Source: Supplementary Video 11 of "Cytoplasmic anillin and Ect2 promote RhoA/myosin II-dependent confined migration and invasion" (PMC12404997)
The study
The authors let human tumour cells migrate through narrow collagen I-coated microchannels, and also through gels and living tissue, and test what the cytokinesis proteins anillin and Ect2 do in migrating interphase cells. Ect2 activates the GTPase RhoA and is described as predominantly nuclear in interphase.

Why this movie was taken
It follows Ect2 live during confined migration. One HT-1080 human fibrosarcoma cell expressing two markers is filmed by confocal microscopy entering and migrating inside a confining channel (this class of channel is 10 µm wide and 3 µm high; probably PDMS). Top panel: GFP-Ect2 (green), showing where Ect2 is. Bottom panel: the same cell, NLS-mCherry (red), a nuclear-targeted protein used to monitor nuclear envelope integrity through its nuclear versus cytoplasmic signal. No drug treatment is mentioned. The printed clock runs from 00:00 to 02:05, probably hours:minutes, which would be about 5 min per distinct frame. Scale bar 10 µm.

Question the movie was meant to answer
Where is GFP-Ect2 within the cell during channel entry and migration, and does its distribution change in relation to that of NLS-mCherry?

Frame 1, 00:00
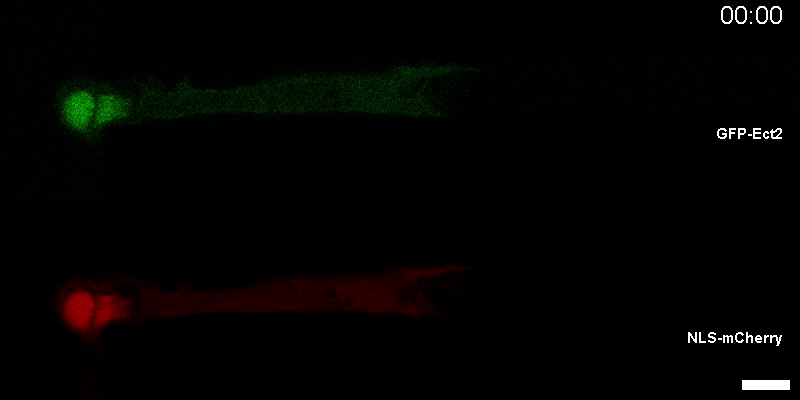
An HT-1080 fibrosarcoma cell is threading itself into a channel only 3 µm high, and its nucleus, the largest and stiffest organelle, is just meeting the entrance. The cell has already sent a long cytoplasmic protrusion, roughly 70 µm, down the channel, ending in a forked leading edge, while the nucleus lags at the rear. The nucleus appears as two bright lobes split by a dark line, most likely one nucleus straddling the channel mouth, with the front lobe inside; the line could be the entrance wall disturbing the light or a real indentation.

Ect2 switches on RhoA, which drives actomyosin contractility. In interphase, import keeps most Ect2 in the nucleus, away from the cortical RhoA it activates in cytokinesis. Squeezing can rupture the nuclear envelope, as known from other confined cells, and could release it. NLS-mCherry tests this: it should spill into the cytoplasm if the barrier breaks and return once the envelope is resealed and import resumes.

For now, both proteins are concentrated in both lobes and only faint in the protrusion, so the nucleus still largely retains them. The weak cytoplasmic signal is probably a baseline pool, although one frame cannot exclude slight earlier leakage.

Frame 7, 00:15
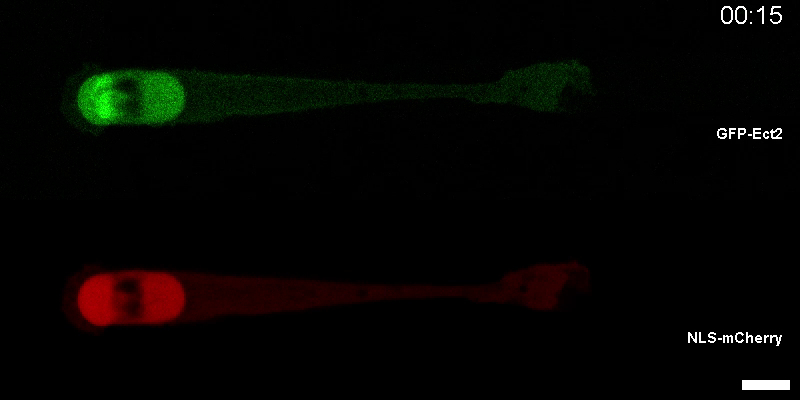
The cell is drawing its nucleus into the channel. The front lobe emerges ahead of a dark gap and lengthens until the nucleus spans about 22 µm and fills the channel width, probably because the low roof flattens it into a wider, longer profile. Meanwhile the leading edge advances some 23 µm, fastest early on, and fans out beyond a thin neck. Traction from this adhesive front and rear contraction could both move the nucleus, but neither force is visible.

The gap excludes both markers and stays nearly in place while the nuclear front passes it, so it probably reflects the entrance step or nucleus out of focus, although nucleoli could contribute. The earlier dark line disappeared before this gap formed, so it was not clearly the same entrance feature.

Both proteins remain concentrated in the nucleus and faint in the cytoplasm, giving no sign of envelope rupture so far. Ect2 alone becomes patchy in the rear half, perhaps through binding to chromatin or nucleoli; NLS-mCherry there is even, or possibly saturated.

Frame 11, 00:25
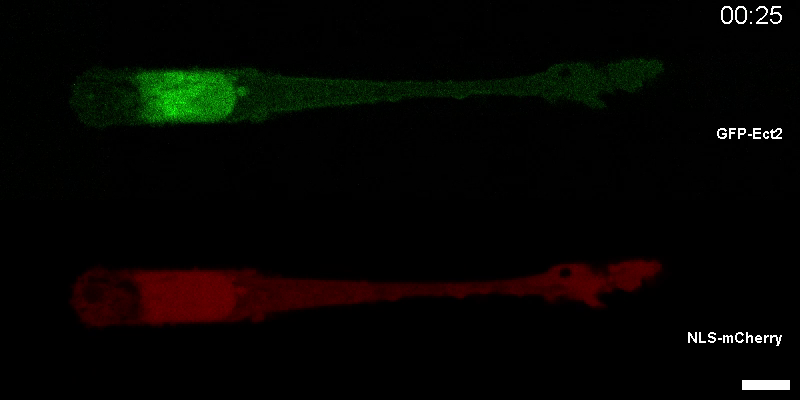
The nucleus slips fully into the channel, and its envelope very probably ruptures as it does so. Until 00:20 the nucleus creeps forward and still holds NLS-mCherry; by 00:25 its rear has jumped about 11 µm, its front about 7 µm, and NLS-mCherry has fallen in the nucleus while rising through the cytoplasm to the leading edge. That opposite change argues for leakage rather than bleaching or focus drift.

A small bud carrying both proteins now projects from the nuclear front. It is probably a bleb, where chromatin or nucleoplasm herniates through weakened lamina, as in other confined cells, but the actual breach is not resolved.

Ect2 responds less: cytoplasmic signal rises modestly while most remains nuclear and patchy. Ect2 is much larger than NLS-mCherry and may be partly bound, so it should escape more slowly. Whether the released fraction activates RhoA is not shown.

The nuclear gap vanished once the nucleus passed the entrance, supporting an entrance effect over nucleoli.

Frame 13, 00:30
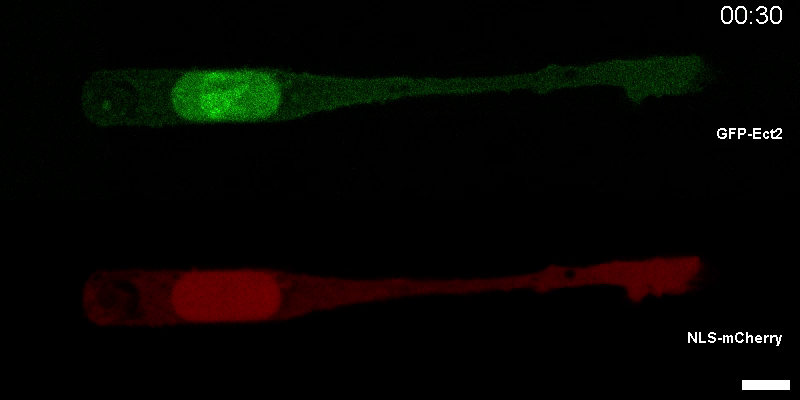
The nucleus travels on down the channel while its envelope probably begins to regain its barrier. NLS-mCherry rises by about 10% inside the nucleus and falls slightly in the cytoplasm just ahead of it, sharpening the nuclear outline, as expected if the breach is being patched and import is reconcentrating the reporter. Much of it remains cytoplasmic out to the leading edge, so recovery is only starting and one interval cannot prove resealing. The front bud dims to a faint trace, perhaps drifting out of focus.

Ect2 moves the other way: its nuclear signal falls by about 8%, leaving a brighter, patchy central pool, and its cytoplasmic signal rises. NLS-mCherry is even across those patches, so they are probably bound Ect2 and not thicker nucleus. The cell's total Ect2 signal does not fall, so bleaching is not needed; a freely moving fraction is probably still leaving around a bound one.

The nucleus advances about 6–9 µm, similar to the leading edge, but the cell rear only 2–3 µm. That lag fits forward pulling better than a push from an advancing rear, but forces are not visible. The nuclear rear has rounded, probably because the entrance no longer restrains it.

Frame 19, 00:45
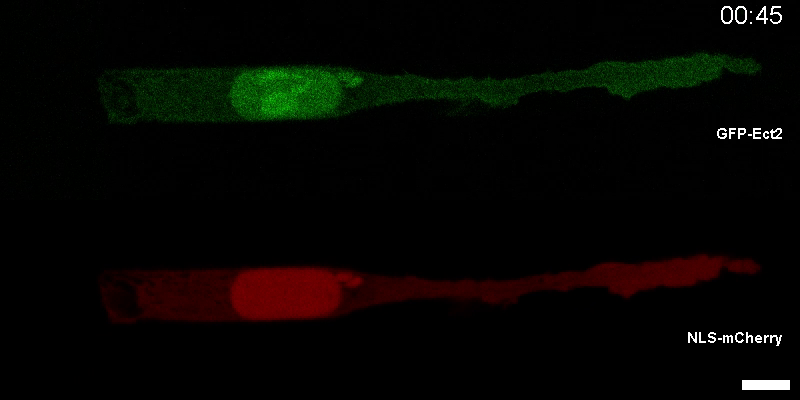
The nucleus is carried deeper into the channel, and its envelope very probably leaks a second time on the way. NLS-mCherry rises in the nucleus by 00:35, drops by about a fifth at 00:40 as the cytoplasm ahead and behind brightens by a similar proportion, then largely refills the nucleus by 00:45. Ect2 in the same nucleus shows no matching dip and rebound, so a focus change is an unlikely cause. The first repair was therefore short-lived, within about 15 min.

The nuclear front again shows its bud carrying both proteins, with two small lobes by 00:45. It dims with the nucleus at 00:40 and refills with it, as expected of a bleb still connected to the nucleus, although a separate fragment that leaks and refills at the same time is possible.

Ect2 remains mainly nuclear and patchy but drains steadily: its nuclear signal falls by about 20% while the cytoplasm gains, lowering the nuclear excess from about 3.9-fold to 2.7-fold. It keeps falling while NLS-mCherry refills, so it is leaving, or failing to return, even when import works. Total Ect2 signal holds steady, arguing against bleaching.

The nucleus advances about 13 µm and the cell rear only 3–4 µm, stretching the cytoplasm between them and again favouring forward pulling. The leading edge gains about 11 µm, mostly by 00:40, then stalls and narrows to a thin tip.

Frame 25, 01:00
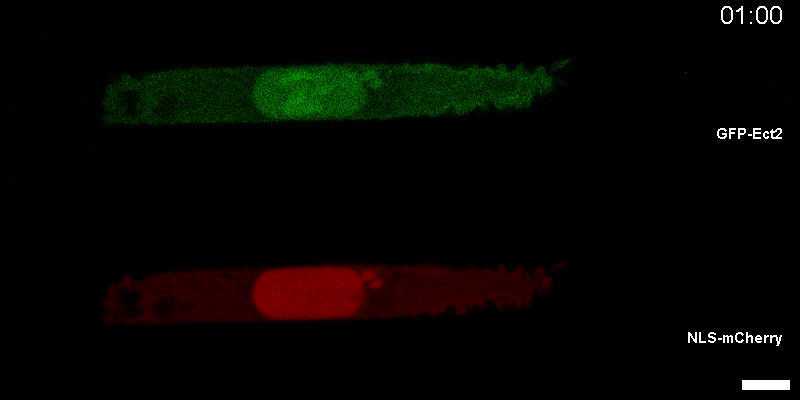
The cell loses its front anchorage and pulls its long protrusion back toward the nucleus. The leading edge retreats about 40 µm, speeding up from roughly 11 to 17 µm per 5 min, while the cytoplasm ahead of the nucleus widens to fill the channel. Small knobs cover the shrinking front and appear at the rear, probably blebs or membrane folds, with a thin remnant at the tip that may be a retraction fibre. Failing adhesion under strong actomyosin contraction would explain this.

Ect2 keeps shifting outward. Its nuclear signal falls by more than a tenth while the cytoplasm ahead brightens and total signal holds steady, so this is redistribution more than bleaching. By 01:00 Ect2 is also about a quarter brighter along the front margin than in the cell interior; NLS-mCherry shows almost no such rim. That suggests Ect2 at or just under the membrane, where RhoA acts. In dividing cells Ect2 reaches the cortex through its PH domain, which also binds anillin [PMC3325936]. Released Ect2 driving this contraction is therefore attractive, but neither RhoA activity nor force is shown.

The nucleus advances only 4–5 µm, slowing as the front collapses, which supports earlier forward pulling. The rear makes little net progress.

NLS-mCherry dips slightly in the nucleus at 00:50, then climbs to its highest level since entry by 01:00, so barrier and import are probably recovering. The two-lobed bud endures, favouring a persistent bleb.

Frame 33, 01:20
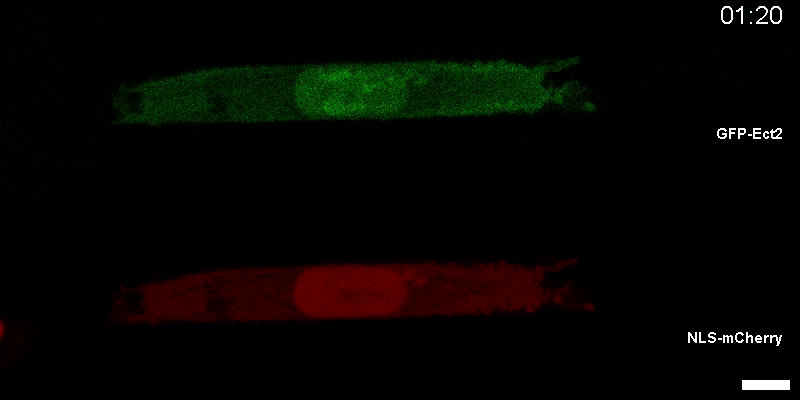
The nuclear envelope very probably ruptures again, a third clear leak, now well inside the channel. The nucleus holds NLS-mCherry strongly through 01:10 apart from a small dip at 01:05, then loses most of its excess by 01:15 as cytoplasmic signal rises, so leakage explains the change better than bleaching or focus. By 01:20 the nucleus is partly refilled, consistent with early resealing and import. The recovery at 01:00 was therefore real but not durable.

The nucleus moves steadily, about 2 µm per 5 min and slightly slower at the end, so no sudden squeeze triggers this breach. Sustained compression or a weak site reopening is plausible. The bud dims and begins to refill with the nucleus, favouring a connected bleb over a separate fragment.

Ect2 changes far less at the leak. It stays patchy in the nucleus, where it slides by about a tenth over the whole interval, with a substantial cytoplasmic pool, as expected if some is bound or escapes slowly. Its rim along the front margin persists at about 1.2 to 1.4 times the interior, while NLS-mCherry stays even from margin to interior. Cell thickness or folds would brighten both, so Ect2 near the front cortex is the better reading.

The front stops retracting by about 01:05 and sends out new, forked protrusions from 01:10, so the cell is trying to regain anchorage.

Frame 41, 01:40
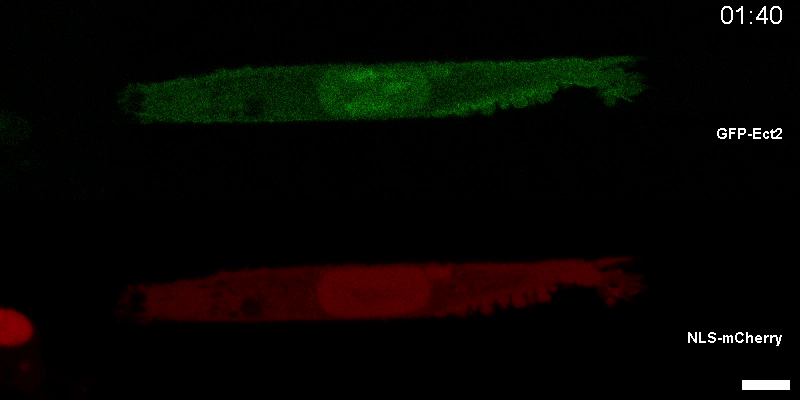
The nucleus refills, then very probably ruptures a fourth time. NLS-mCherry reconcentrates in the nucleus and clears from the cytoplasm from 01:25 to 01:35, so resealing and import worked again. By 01:40 the nuclear excess has collapsed and the cytoplasm has brightened out to the front. A neighbouring cell's nucleus stays bright, arguing against bleaching or weaker illumination.

The two-lobed bud swells, fills and drains with the nucleus, strengthening the case for a connected bleb. It could be the weak, reopening site, though the breach itself is not resolved. The nucleus barely moves until 01:35, then advances about 3 µm as the leak appears, so renewed deformation may contribute.

Ect2 in the nucleus has almost stopped falling: it slips by only a few percent and shows no step at the leak, although NLS-mCherry pours out. The mobile Ect2 has probably come close to balance across the envelope, leaving patches of bound protein. The rim along the front margin persists, strongest around 01:25 and 01:30, and NLS-mCherry does not share it, which supports Ect2 at or near the cortex.

The front extends 6 µm, retracts 12 µm, then regains about 16 µm, with knobs probably marking blebs or folds; its anchorage remains unstable.

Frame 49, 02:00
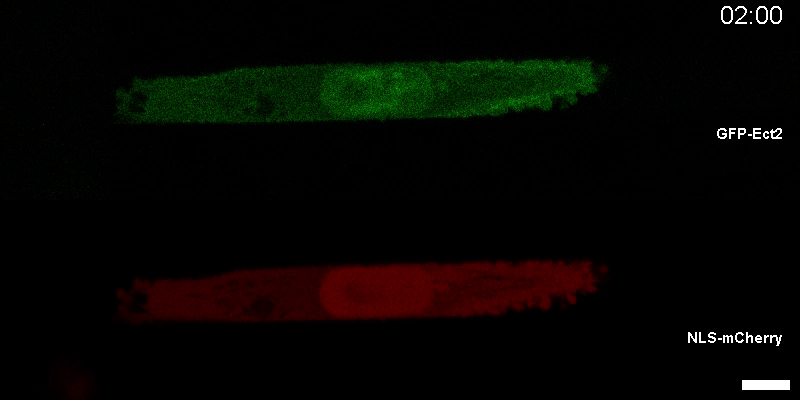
The nuclear envelope completes another repair-and-leak cycle, and very probably ruptures a fifth time. NLS-mCherry refills the nucleus by 01:45 and stays concentrated through 01:55, then loses most of its nuclear excess by 02:00 as the cytoplasm brightens. The neighbouring nucleus has left view, but that opposite change still argues for leakage. The clear collapses, first seen at 00:25, 00:40, 01:15, 01:40 and 02:00, are 15 to 35 min apart with no steady trend, suggesting an envelope that reseals each time but stays weak.

The nucleus makes almost no net progress, so large-scale movement is not required. Its bud refills, enlarges and reaches 2–3 µm farther forward by 01:55, then fades with the leak. Stretching there may reopen the envelope, though the breach is unseen.

Ect2 barely changes through the cycle: the nucleus stays patchy and near a constant level, the cytoplasm keeps its large pool, and neither follows the NLS-mCherry swings. Slow exchange, binding or weak re-import could each explain that. Ect2 remains 20–30% brighter along the front margin than in the interior, a rim that NLS-mCherry lacks, so folded edges alone do not explain it and a cortical pool is likely.

The front retracts slightly, re-extends by 01:55, then withdraws about 6 µm, still without stable anchorage.

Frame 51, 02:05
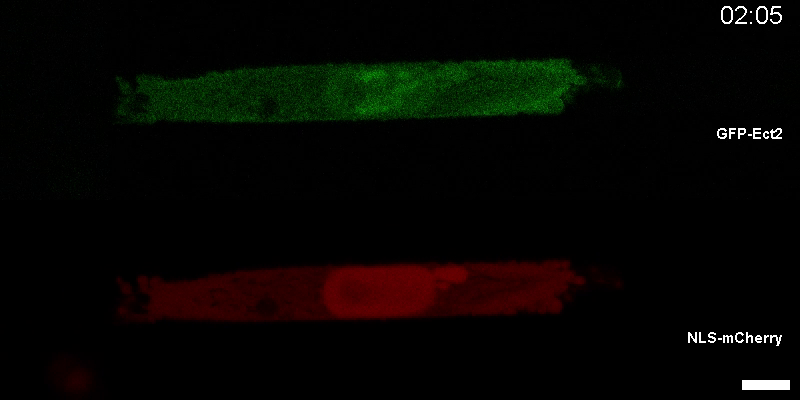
The nucleus starts to restore its barrier again: within 5 min NLS-mCherry reconcentrates in it and dims somewhat in the cytoplasm, as expected from resealing and renewed import. The bud brightens with it, again favouring a connected bleb. The nucleus shifts forward less than 1 µm.

Ect2 does not join this recovery. It dims by about an eighth in the rear of the nucleus, blurring the outline there, while the rest of the nucleus and its bright patches hold their level. NLS-mCherry also refills least in that rear part, so local nuclear shape or focus may contribute, and a fresh wave of Ect2 escape is not shown. Slow or blocked re-import, with the patches as a bound remnant, would explain why the reporter returns and Ect2 does not. Over the whole movie Ect2 shifts from about five times brighter in the nucleus than in the cytoplasm to less than one and a half times, while NLS-mCherry cycles. Its front rim is still present; RhoA activation remains unseen.

The cell front withdraws about 5 µm and becomes blunt and wide, with fewer side knobs and a faint remnant ahead, probably a retraction fibre or thin protrusion. The rear holds still, so the cell shortens without advancing.

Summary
An interphase cell keeps Ect2, a RhoA activator, mostly in the nucleus, so the nuclear envelope separates it from cortical RhoA. This HT-1080 cell pulls its nucleus into the 3-µm-high channel between 00:00 and 00:25. As the nucleus slips in, NLS-mCherry falls in the nucleus and rises in the cytoplasm, so the envelope very probably ruptures. The reporter refills the nucleus and leaks again at about 00:40, 01:15, 01:40 and 02:00, as expected from repeated resealing and import; the last refilling is under way at 02:05. Ect2 does not cycle this way. From the first leak its nuclear signal drains steadily while the cytoplasm gains, then levels off by about 01:25 with bright patches left. The long protrusion collapses by about 40 µm between 00:45 and 01:00, and an Ect2 rim, not shared by NLS-mCherry, is present along the front margin from 01:00. The knobby front then extends and retracts repeatedly. The nucleus slows to almost no net progress, probably because the cell lacks stable front anchorage. RhoA activity and contractile force are not shown.

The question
The movie answers the location question clearly for this one cell, and the relation to NLS-mCherry partly. Ect2 is about five times brighter in the nucleus than in the cytoplasm through entry until 00:20, about twice as bright at 01:00, and less than one and a half times by 02:05. The total Ect2 signal in the imaged cell stays almost constant from 00:30, so it moves out of the nucleus and bleaching is not needed. The shift begins with the first leak but continues while NLS-mCherry refills, and it is not reversed. Later leaks cause no visible step in nuclear Ect2, probably because its mobile part is already near balance. Escape through ruptures followed by poor re-import fits best, but export and binding could contribute. Without an unruptured GFP-Ect2 control, the movie does not prove that rupture causes Ect2 exit. Ect2 at or near the front cortex is well supported from 01:00, at 1.1 to 1.4 times the interior, though no membrane marker confirms the site.

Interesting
1. The envelope leaks repeatedly, often while the nucleus barely moves, at irregular intervals of about 15, 35, 25 and 20 min. In HT-1080 cells, repair and re-import after rupture depend on CHMP7, an ESCRT-III protein [PMC5896979]; here repair may leave weak sites that fail under sustained compression. Imaging cGAS or BAF with NLS-mCherry in many cells, with and without lamin A or ESCRT-III depletion, would test it.

2. A two-lobed bud at the nuclear front, first seen with the first leak, fills and drains with the nucleus and grows over successive cycles. It is probably a connected bleb and possibly the reopening site. Lamin and DNA labels, plus photobleaching the bud, would show whether it is connected and whether leaks start there.

3. The front collapses and becomes knobby 20–35 min after the first leak, while Ect2 is leaving the nucleus and a rim appears at the front margin. In interphase HeLa cells, Ect2 without a working NLS stays cytoplasmic and causes rounding, and the rounding induced by mislocalized Ect2 needs Rho kinase and myosin II [PMC3763371], so escaped Ect2 could raise contractility here. Adhesion failure could act alone, so this is a guess. A RhoA biosensor, and Ect2 lacking its GEF activity or its NLS, would separate them.

